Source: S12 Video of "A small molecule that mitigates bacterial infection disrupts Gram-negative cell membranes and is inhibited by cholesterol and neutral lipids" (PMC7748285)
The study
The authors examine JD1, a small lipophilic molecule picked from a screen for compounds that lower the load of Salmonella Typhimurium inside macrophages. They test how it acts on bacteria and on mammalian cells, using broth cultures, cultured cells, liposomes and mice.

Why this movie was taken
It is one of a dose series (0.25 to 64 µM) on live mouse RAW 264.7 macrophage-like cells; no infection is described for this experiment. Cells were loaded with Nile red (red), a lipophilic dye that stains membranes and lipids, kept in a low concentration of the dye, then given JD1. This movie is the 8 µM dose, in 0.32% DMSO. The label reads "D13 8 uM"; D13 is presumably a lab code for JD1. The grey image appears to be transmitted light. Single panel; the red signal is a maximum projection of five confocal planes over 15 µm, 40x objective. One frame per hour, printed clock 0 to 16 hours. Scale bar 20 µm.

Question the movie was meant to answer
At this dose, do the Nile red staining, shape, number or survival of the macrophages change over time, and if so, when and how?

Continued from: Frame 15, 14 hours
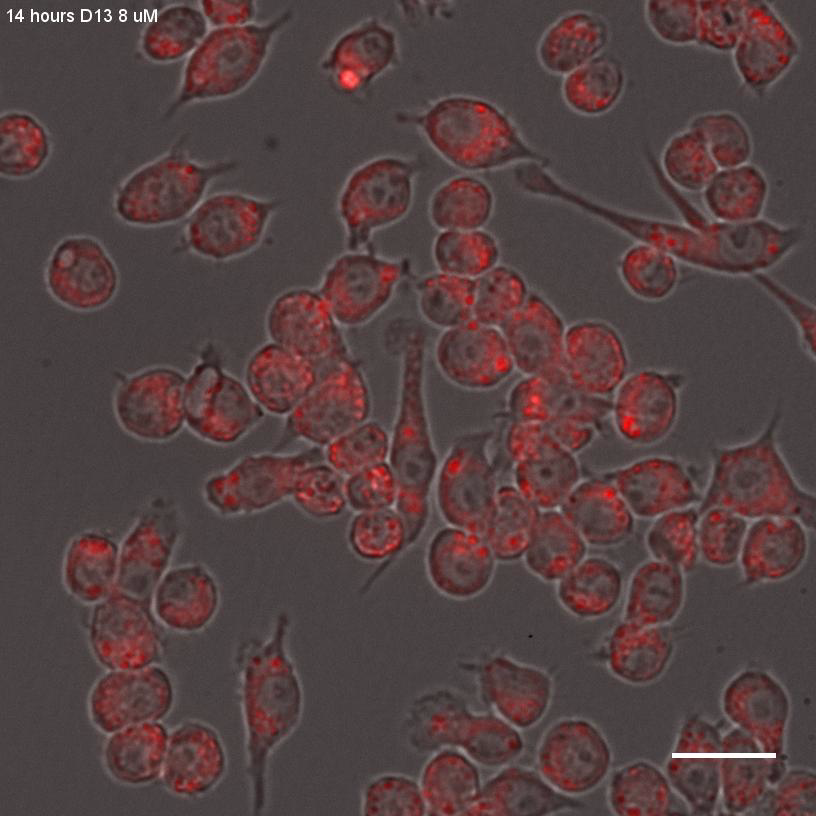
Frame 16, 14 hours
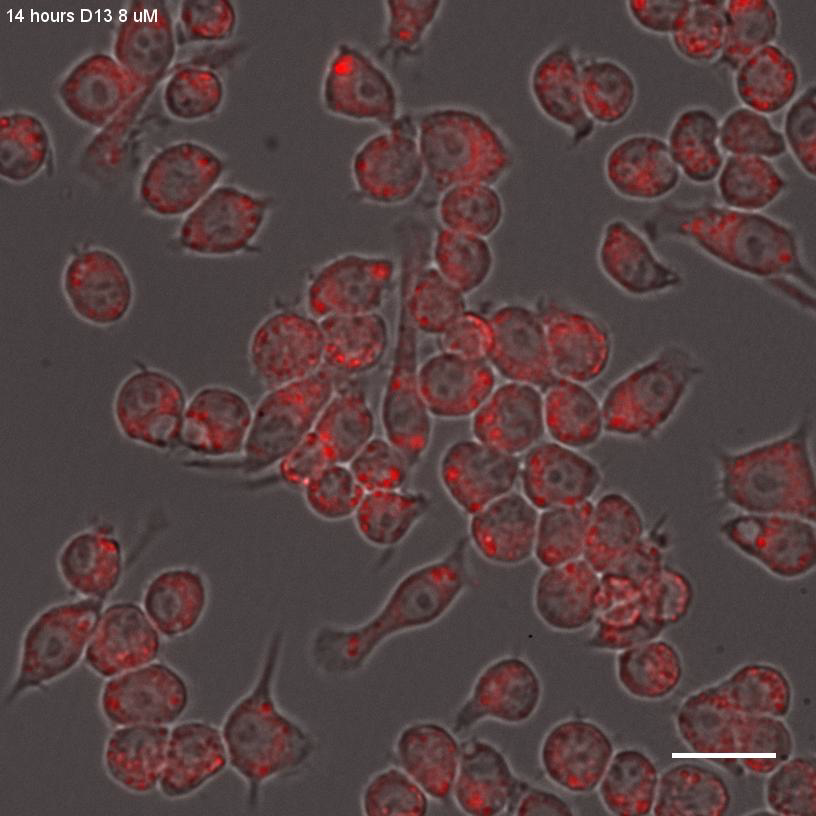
The macrophages spend this interval crawling, so polarity, adhesion turnover and contractility still work this late in JD1. The spindle in the central gap has pushed its leading end about 20 µm further, advanced its nucleus and released the rear that had been anchored, completing a protrude-and-retract step. Another spindle with a broad lamella now lies below the right-hand cluster, probably a cell that crawled out. The long upper-right spindle has withdrawn its far arm.

The formerly compact top cell is larger, with a clear nucleus, and its bright lipid-rich deposit now lies at the opposite end, further evidence that it is alive.

I can trace no certain division; the left-hand groups seem only rearranged over this hour, although both frames print 14. Clear vacuoles persist in two left-hand cells and one appears in a right-hand cell, possibly macropinosomes. Crumpled, strongly stained bodies low in the right-hand cluster could be stacked or dying cells. Coarse Nile red foci, probably droplets, remain in most cells but have stopped increasing, without lysis across the population.

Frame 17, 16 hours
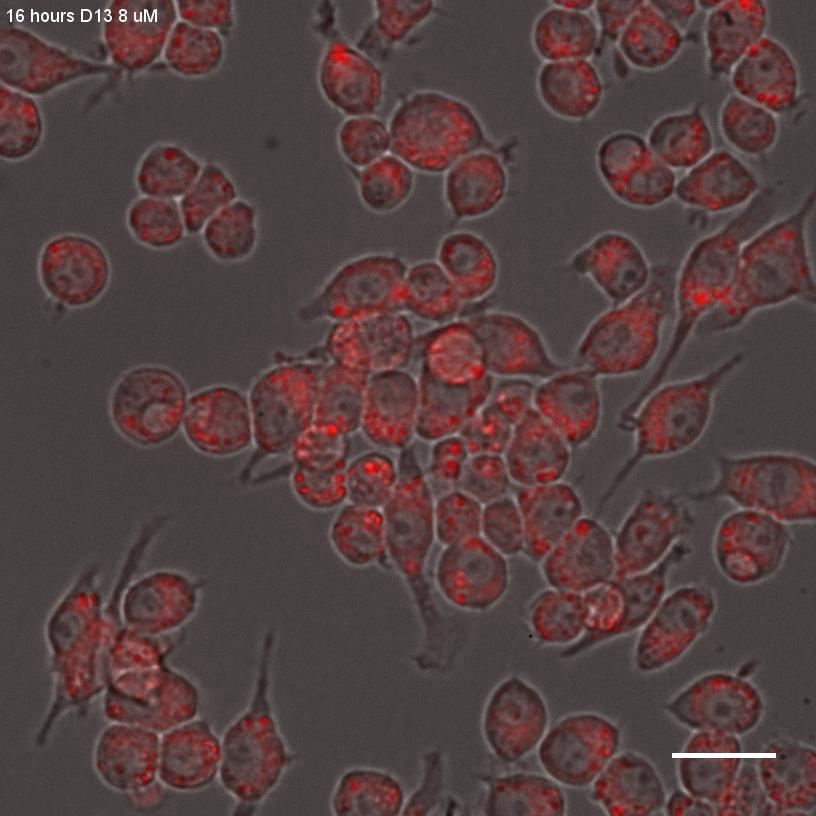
The macrophages are still dividing sixteen hours into JD1. The isolated upper-left pair has become a tight group of four smaller cells within the last hour, most likely because both divided. The round cell below the lipid-rich top cell has probably also divided, since two small cells now lie there. Small cells packed into the centre of the right-hand cluster may be further daughters, but crowding hides their ancestry.

Long spindles have appeared at right, and the spindle in the central gap is gone from its place, so adhesion and motility persist. The top cell has regrown a process and keeps its bright deposit.

Clear compartments persist in left- and right-hand cells, so these are probably long-lived vacuoles. Several strongly stained round or crumpled bodies sit on neighbours and could be dying or loosely attached cells; similar bodies lie on crowded cells at 0.25 µM JD1. Coarse Nile red foci, probably droplets, mark about nine tenths of the cell layer at an unchanged density, while cells at 0.25 µM stay free of them however crowded they are. This dose therefore probably makes most macrophages store lipid without evident mass death or a lasting division block; subtler slowing would need cell counts.

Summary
RAW 264.7 macrophages alternate between attachment, crawling and division, and Nile red reports the membranes and neutral lipids that support this. At 0 hours the cells were intact rounds and spindles with diffuse to mottled staining. From 0 to 6 hours many divided, and spindle daughters respread and separated, so spindle function, cytokinesis and adhesion worked with JD1 present. At 8 to 10 hours I traced no clear division, but the cells extended, retracted and reversed polarity. Divisions were visible again at 12 to 16 hours, and by the end the cells formed crowded clusters. One lower-left cell blebbed and shrank at 6 hours, probably by apoptosis. A small, strongly stained top cell contracted to a sphere at 4 hours, yet crawled at 12 hours with a bright lipid-rich deposit. Nile red dimmed by about 14% in the first hour, then gathered into bright foci, probably lipid droplets. These were rare until 2 hours, began to appear by 4, marked about two thirds of the cell layer at 8 and nearly nine tenths by 12, then levelled off.

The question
Largely answered. Survival: the population persists to 16 hours with one probable apoptosis, a few possibly dying cells and no widespread lysis. Number: cells keep dividing, and after the field settles the stained area grows about 1.6-fold by 16 hours, the same as at 0.25 µM. This does not suggest strong slowing, although area is not a cell count. Shape changes reversibly, without a shared rounding or blebbing response. Nile red is what changes. The first-hour dimming also occurs at 0.25 and 64 µM, so it belongs to the dye. The later foci rise with dose: absent at 0.25 µM, rare at 2, intermediate at 4, abundant at 8, and earlier and denser at 16 µM, where growth stalls and many cells die. At 64 µM the cells are rounded and motionless by 4 hours. Crowding, medium and dye handling therefore do not explain the foci; JD1 most likely causes them. Other work reports that host cholesterol and neutral lipids appear to protect mammalian cells from JD1 (PMC8510524), so storage could be protective, but nothing here tests that. Nile red alone cannot separate droplets from lipid-rich lysosomes, and no vehicle movie of this series was available, so 0.25 µM stands in for it.

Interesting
1. Visible divisions came in two bursts, at 0 to 6 and 12 to 16 hours. Fresh medium or plating may have partly synchronised the cells, or JD1 may have slowed them briefly. The stained area kept growing through the lull about as fast as at 0.25 µM, which favours interphase growth. Confidence is moderate, because crowding hides divisions. Lineage tracking with a FUCCI cell-cycle reporter, with and without JD1, would separate these.

2. A binucleate cell with a lipid-stained band between its nuclei stayed whole into the first frame printed 6 hours and an hour later was replaced by two or three smaller cells. It probably entered mitosis, perhaps a multipolar one yielding unequal chromosome sets, although a dividing neighbour could supply the third cell. Confidence is good that it was binucleate, low about its daughters. Histone and centrosome markers imaged every few minutes would show the outcome.

3. Cells loaded with foci still crawl and divide at 8 µM, while 16 µM kills many cells carrying similar foci. Storage may buffer a lipophilic compound until its capacity is exceeded, or the foci may merely mark growing stress. Confidence is good that foci rise with dose, low about their role. A perilipin marker with LAMP1 would identify them, and blocking triglyceride synthesis during JD1 would test protection. Clear compartments in some cells at 12 to 16 hours need the same markers plus fluorescent dextran.

